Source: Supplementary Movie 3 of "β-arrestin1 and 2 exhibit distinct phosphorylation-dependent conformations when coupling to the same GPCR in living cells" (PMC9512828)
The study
The authors use human HEK293-derived cells to compare how two adaptor proteins, β-arrestin1 and β-arrestin2, bind the parathyroid hormone 1 receptor (PTH1R), and how receptor-phosphorylating kinases (GRKs) and the arrestin finger loop contribute.

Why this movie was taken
It is one of six live confocal movies accompanying the localisation experiments. Cells express PTH1R-CFP (blue), a β-arrestin-YFP (green) and the early endosome marker Rab5-mCherry (red). Cells in these experiments are stimulated with 100 nM PTH(1-34). The file does not say which arrestin (1 or 2, normal or lacking the finger loop, dFLR) or which cells (β-arrestin1/2 knockout, or lacking GRK2, 3, 5 and 6) are shown. Single merged panel; the clock runs from 0 to 780 s over 27 frames, about 30 s apart. The moment of hormone addition is not marked. Scale bar 10 µm.

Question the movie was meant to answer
Does the distribution of receptor, β-arrestin and Rab5 change over time after hormone stimulation, and if so, where and when?

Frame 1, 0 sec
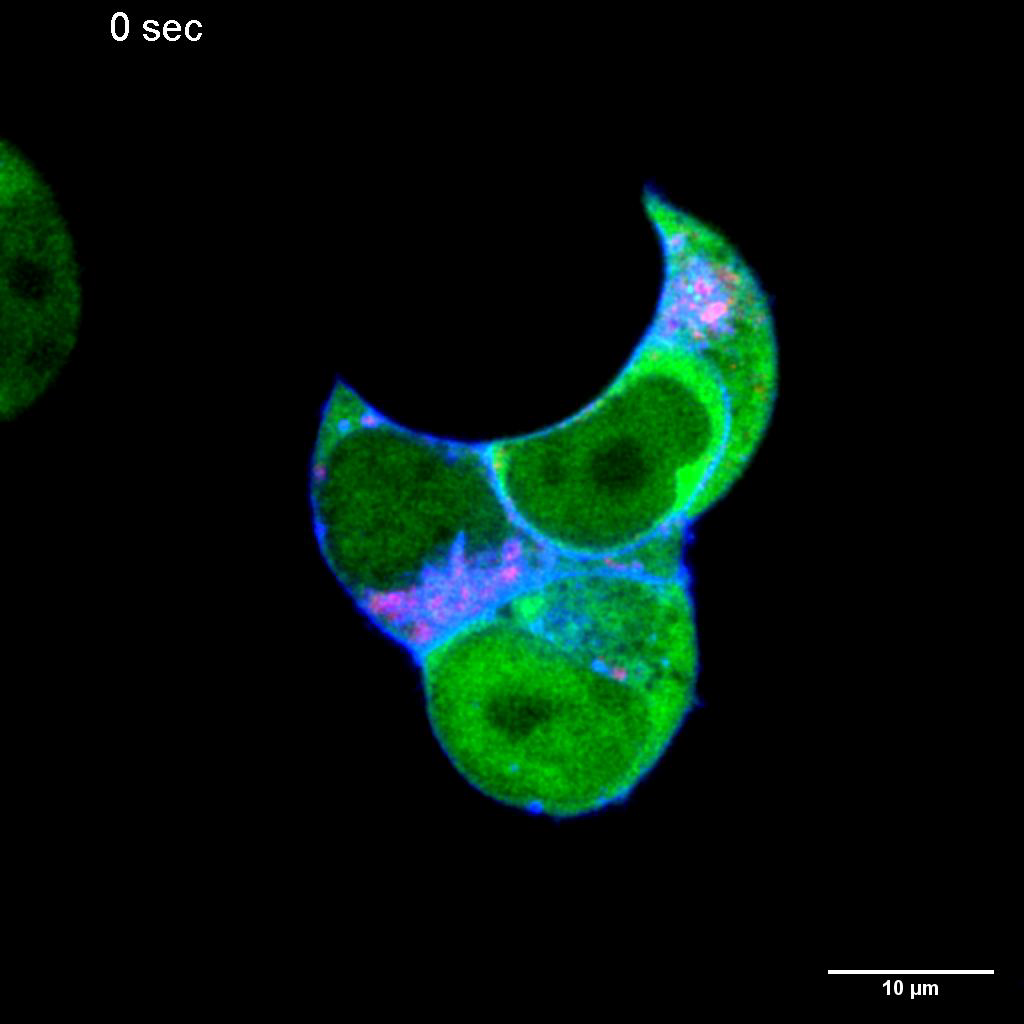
PTH1R is a class B GPCR that, once bound by PTH, activates mainly Gs and is phosphorylated on its C-terminal tail by GRKs. β-arrestin then leaves the cytosol, docks on the phosphorylated tail and can insert its finger loop into the receptor core. In other work, the complex gathers in clathrin-coated pits and often stays together into Rab5-positive early endosomes. The experiment asks which of these steps the cell can still perform with a given arrestin and set of GRKs.

Here the cells look largely unstimulated. PTH1R outlines the plasma membrane and the cell-cell contacts, and a second pool sits beside the nucleus, probably receptor in the secretory pathway plus some that is constitutively internalised. Rab5 endosomes cluster in that same region, so overlap there does not yet show hormone-driven uptake. β-arrestin is diffuse through the cytosol. A pair of tiny arrestin-rich dots sits in the crescent-shaped cell without matching PTH1R or Rab5 spots, so small aggregates or other arrestin-bearing structures exist before any response. Faint overlap with PTH1R at the contacts could be basal binding or simply cytosol pressed against the membrane. β-arrestin also enters the nuclei but spares the nucleoli; since β-arrestin2 is normally exported from the nucleus, this hints at β-arrestin1 without proving it. The neighbour at the edge has arrestin but little visible receptor, making it a potential internal control.

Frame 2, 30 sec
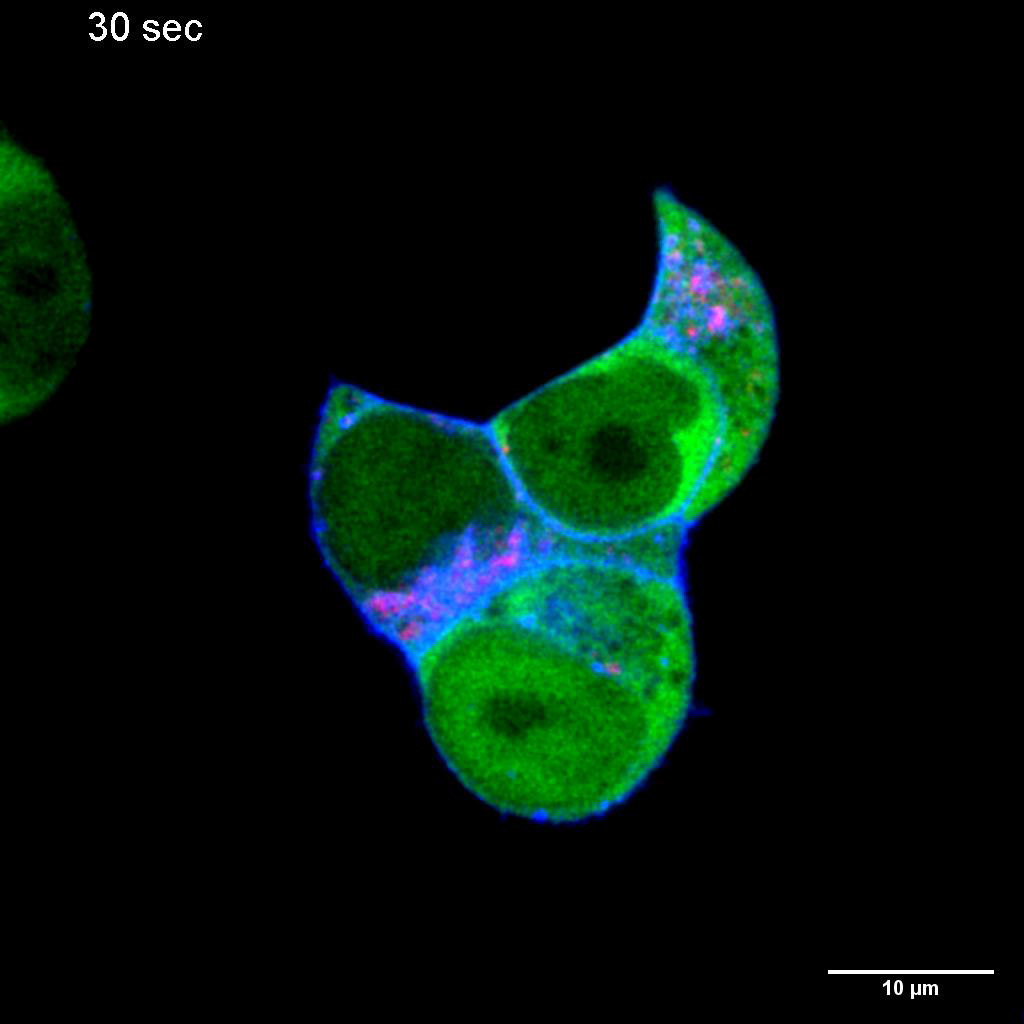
The cells changed shape over these 30 seconds, but the PTH1R-arrestin system did not clearly respond. The smooth concave edge shared by two cells has broken into straighter segments: the middle cell and its nucleus now bulge outward, and the edge is drawn to a corner where their contact meets the free surface. So round an indentation suggests the cells had been moulded against something unlabelled, probably an untransfected neighbour, and relaxed as it moved. Liquid added with the hormone could have disturbed them, and a small change in focal plane could contribute, so the deformation is not itself evidence of PTH action.

PTH1R still lines the surface and contacts, while β-arrestin still fills the cytosol and nuclei, without a bright line or patches along the receptor-rich membrane. Rab5 endosomes and nearby receptor vesicles have shifted within the same clusters, as expected from ordinary vesicle motion and the deformation. In three of the paper's other movies, which carry the same clock, β-arrestin already begins to gather at the membrane by 30 s. If hormone was added at the same point here, recruitment in these cells is slower or weaker; otherwise it has not yet acted.

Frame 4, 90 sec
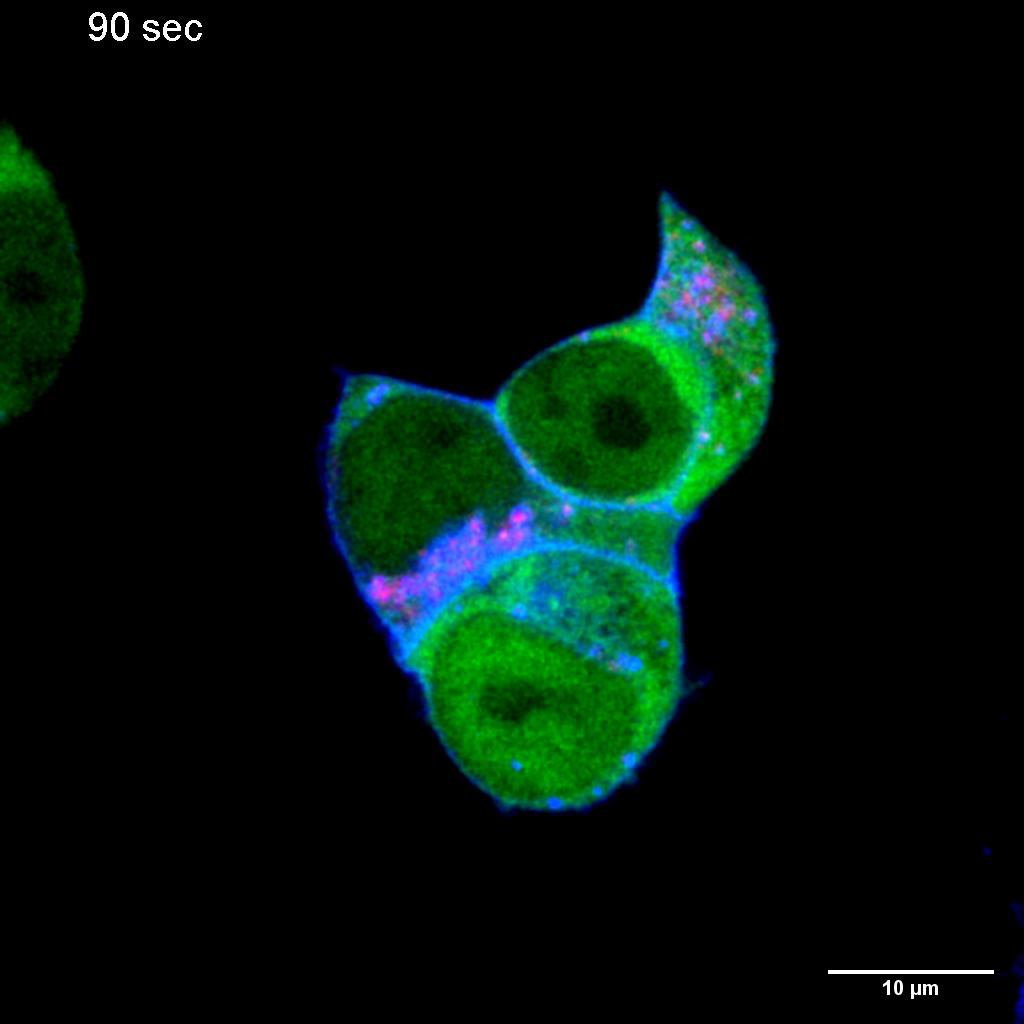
PTH1R and Rab5 vesicles are more prominent, but the arrestin step still cannot be seen clearly. In the crescent-shaped cell, the clustered endosomes now look like smaller, more separate puncta. Several carry both PTH1R and Rab5, including two beside the contact with the middle cell. In the lowest cell, PTH1R patches at the free edge and beside the nucleus have become more conspicuous. This could be early uptake, since receptor can reach Rab5 endosomes within minutes of PTH in other work, but the vesicles may simply have moved into view: a nucleolus newly visible in the left cell suggests the optical section has shifted.

β-arrestin remains mostly diffuse in the cytosol and nuclei. The palest puncta could contain all three proteins, but they sit in arrestin-rich cytosol, so overlap alone does not show recruitment.

The middle cell keeps rounding up, and its nucleus lost its notch by 60 s, consistent with continued mechanical relaxation, though the shift in section may contribute.

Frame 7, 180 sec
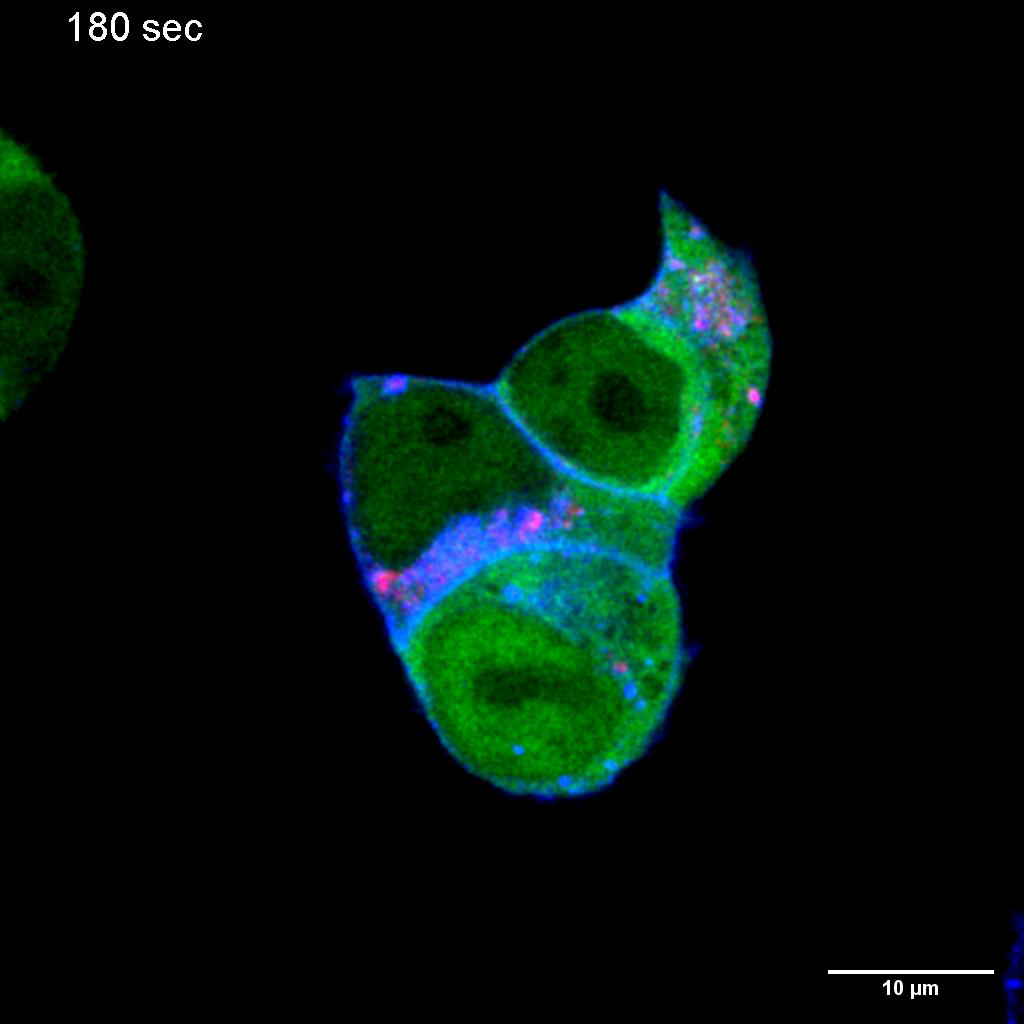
Β-arrestin has still not visibly moved to the receptor by 180 s: it stays diffuse in cytosol and nuclei, without a brighter arrestin rim or new arrestin-rich puncta on endosomes. In several of the paper's other movies, on the same clock, arrestin has formed obvious membrane puncta by 60–90 s. If hormone was added at the same point here, this arrestin and GRK background binds only weakly; a later addition cannot be excluded from this movie alone.

What changes is endosome traffic, and some of it is reversible. At the left cell's upper corner, Rab5 seen with the receptor patch at 0 s faded by 60–90 s and is back from 120 s. In the lowest cell, the Rab5 spot beside the nucleus was likewise faint or absent at 90–120 s and returns by 150 s, as the PTH1R patch there gives way to separate puncta. Endosomes docking beside receptor compartments, or moving through the section, could explain both better than new Rab5 acquisition. Arrestin-free holes nearby are probably unlabelled vesicles or other organelles. PTH1R remains on the membrane, so any uptake is modest.

The left cell's nucleolus sharpens again, so focal drift could still bring some of these vesicles into view.

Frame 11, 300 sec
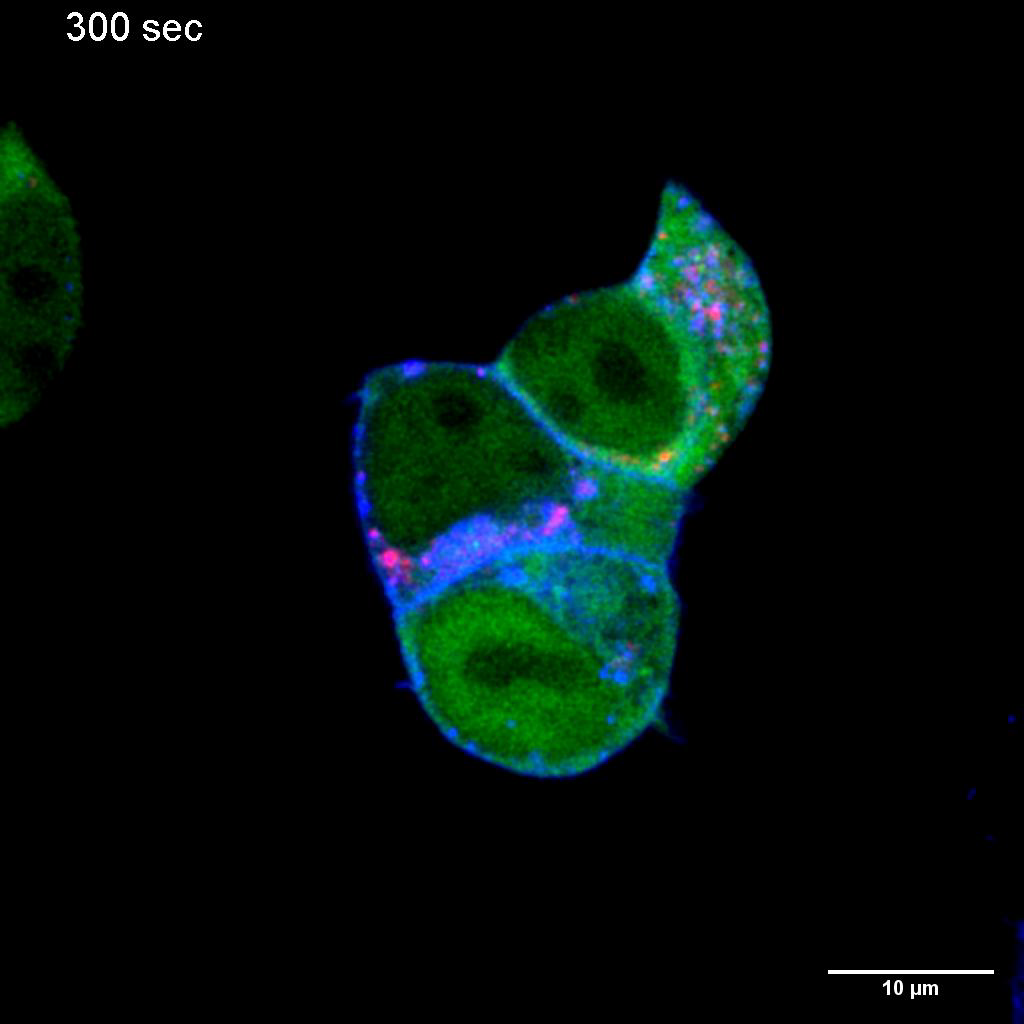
PTH1R and Rab5 vesicles become more discrete, but β-arrestin has not clearly followed. In the crescent-shaped cell, the crowded cluster resolves into puncta spread through the cytosol, and receptor patches line its free edge. In the left cell, PTH1R-Rab5 puncta separate from the perinuclear pool toward the middle cell. Uptake and endosome sorting could produce this, but nucleoli sharpen in the left and middle nuclei, so a shifted optical section is probably contributing.

β-arrestin remains in cytosol and nuclei. Its signal has fallen by about 30% since 0 s in the receptor-expressing group and about as much in the receptor-poor neighbour at the edge, so the dimming is probably mostly bleaching rather than departure toward receptor. In the lowest cell the receptor-lined rim has kept its arrestin better than the cytosol beneath, and the two are now nearly equal. That could be weak recruitment or a change in the section through a thin cell edge; no arrestin-rich line stands out. Rab5 spots overlapping arrestin appear by 270–300 s beside the middle nucleus, carrying little obvious PTH1R; they may be endosomes in arrestin-rich cytosol.

The receptor line between the middle cell and the crescent, sharp and set off from the nucleus at 0 s, has blurred, probably because a tilted cell contact is leaving focus.

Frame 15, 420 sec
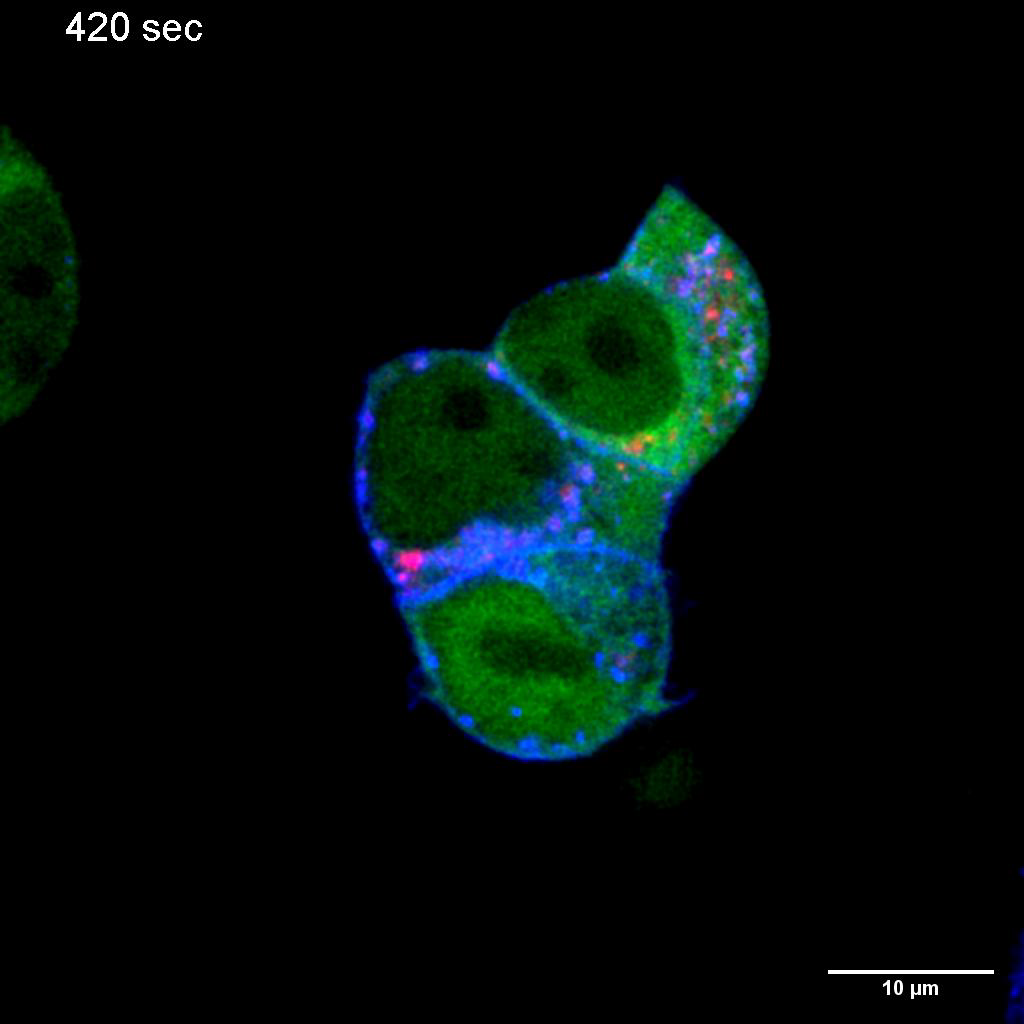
PTH1R seems to be gathering into discrete compartments at and just beneath the surface, still without visible arrestin. In the left cell, receptor on the free membrane becomes beaded, and by 420 s a prominent PTH1R-Rab5 spot sits where this cell meets the middle one. These could be receptor clusters plus early endosomes just under the membrane, as expected if uptake is proceeding; focal drift could still contribute. In the left cell, about half of the Rab5 spot area now overlaps PTH1R spots, up from about a third in the first 90 s, consistent with modest receptor entry into early endosomes. In the crescent-shaped cell, puncta spread toward the outer edge, with larger PTH1R-Rab5 spots by 390 s, although the overlapping fraction has hardly changed since 30 s. The lowest cell's receptor puncta mostly lack obvious Rab5, so they need not be early endosomes.

β-arrestin remains diffuse, without a bright rim. The Rab5 group beside the middle nucleus tightens at 360–390 s, then spreads again, so it looks like ordinary endosome motion rather than progressive arrestin recruitment. Any uptake may therefore involve weak, brief or no arrestin binding.

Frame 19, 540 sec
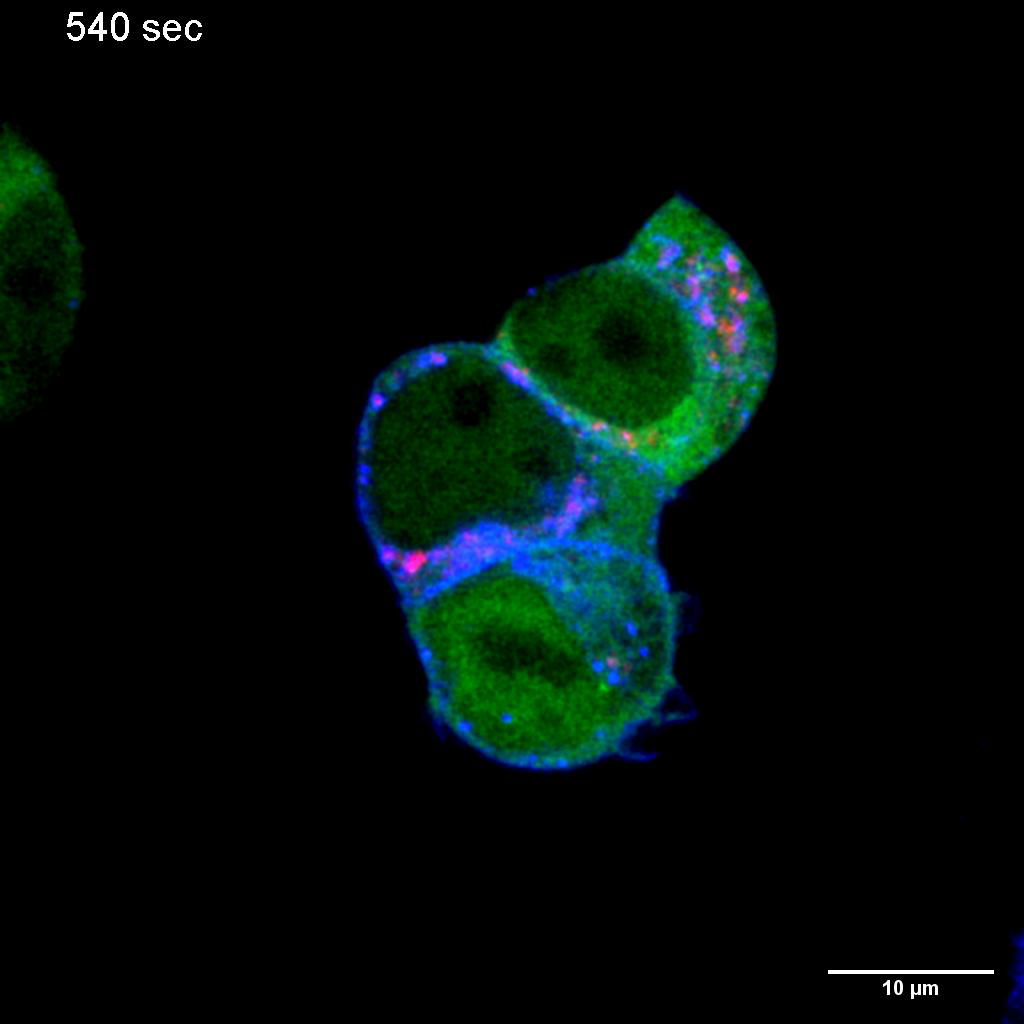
PTH1R- and Rab5-bearing compartments keep regrouping, still without broad arrestin recruitment. In the left cell, receptor vesicles beside the nucleus gather from 480 s into an elongated cluster with some Rab5, and the spot at its upper contact with the middle cell gives way to puncta strung along that contact. This fits endosomes moving and docking or fusing. In the crescent-shaped cell, larger PTH1R-Rab5 spots lie deeper in the cytosol by 540 s, while its outer edge carries fewer receptor puncta, possibly through inward transport.

The lowest cell gains a distinct arrestin-rich dot, present from 480 s near its receptor vesicles. It carries little obvious PTH1R or Rab5, like the dots seen in the crescent since the first frame, so it could be a small aggregate or another compartment rather than a receptor complex. In the left cell a thin arrestin layer at the receptor-lined edge is now somewhat brighter than the nucleus just inside it. Weak membrane binding would do this, but so would a thin strip of cytosol, which holds more arrestin than the nucleus.

The lowest cell also loses receptor patches along its lower edge while receptor-lined protrusions change shape. Internalisation or membrane remodelling could explain this, though a nearby arrestin-positive cell fragment leaves view by 510 s, so section drift remains possible.

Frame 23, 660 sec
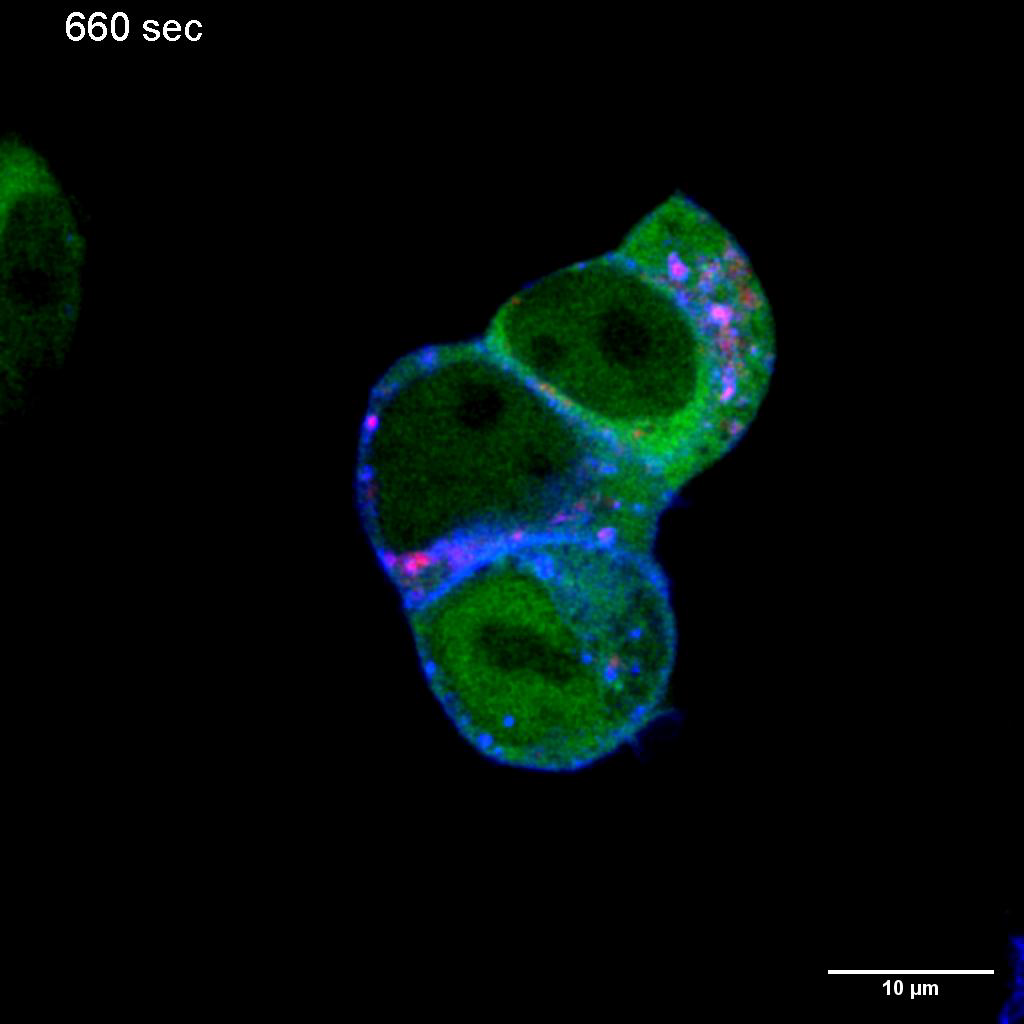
The PTH1R-Rab5 compartments keep redistributing, while β-arrestin stays in cytosol and nuclei, still without a bright membrane rim. In the left cell, the elongated cluster beside the nucleus thins from 570 s and becomes separate puncta in the neighbouring cytosol by 660 s, reversing the earlier gathering. A spot on its free edge persists and shows more Rab5 by 630–660 s, perhaps a receptor compartment maturing into an early endosome or meeting one. In the crescent, larger PTH1R-Rab5 spots reach its lower end by 600–630 s, then lie mainly closer to the nucleus. This suggests motile endosomes that cluster and separate, rather than steady one-way uptake.

The lowest cell loses most of its receptor-lined protrusions, probably by retraction, although receptor still lines the membrane. Its arrestin-rich dot persists at 660 s, drifting slightly near the same receptor vesicles without clearly gaining PTH1R or Rab5, as do the dots in the crescent. Such stability without a partner fits small aggregates or another compartment better than a receptor complex in transit.

Between the middle nucleus and the crescent, only a diffuse receptor haze remains and arrestin-rich cytosol appears continuous. The sharp line seen there at 0 s looked like plasma membrane, so the section has probably moved off a tilted contact or membrane fold; whether these are one cell or two stays unresolved.

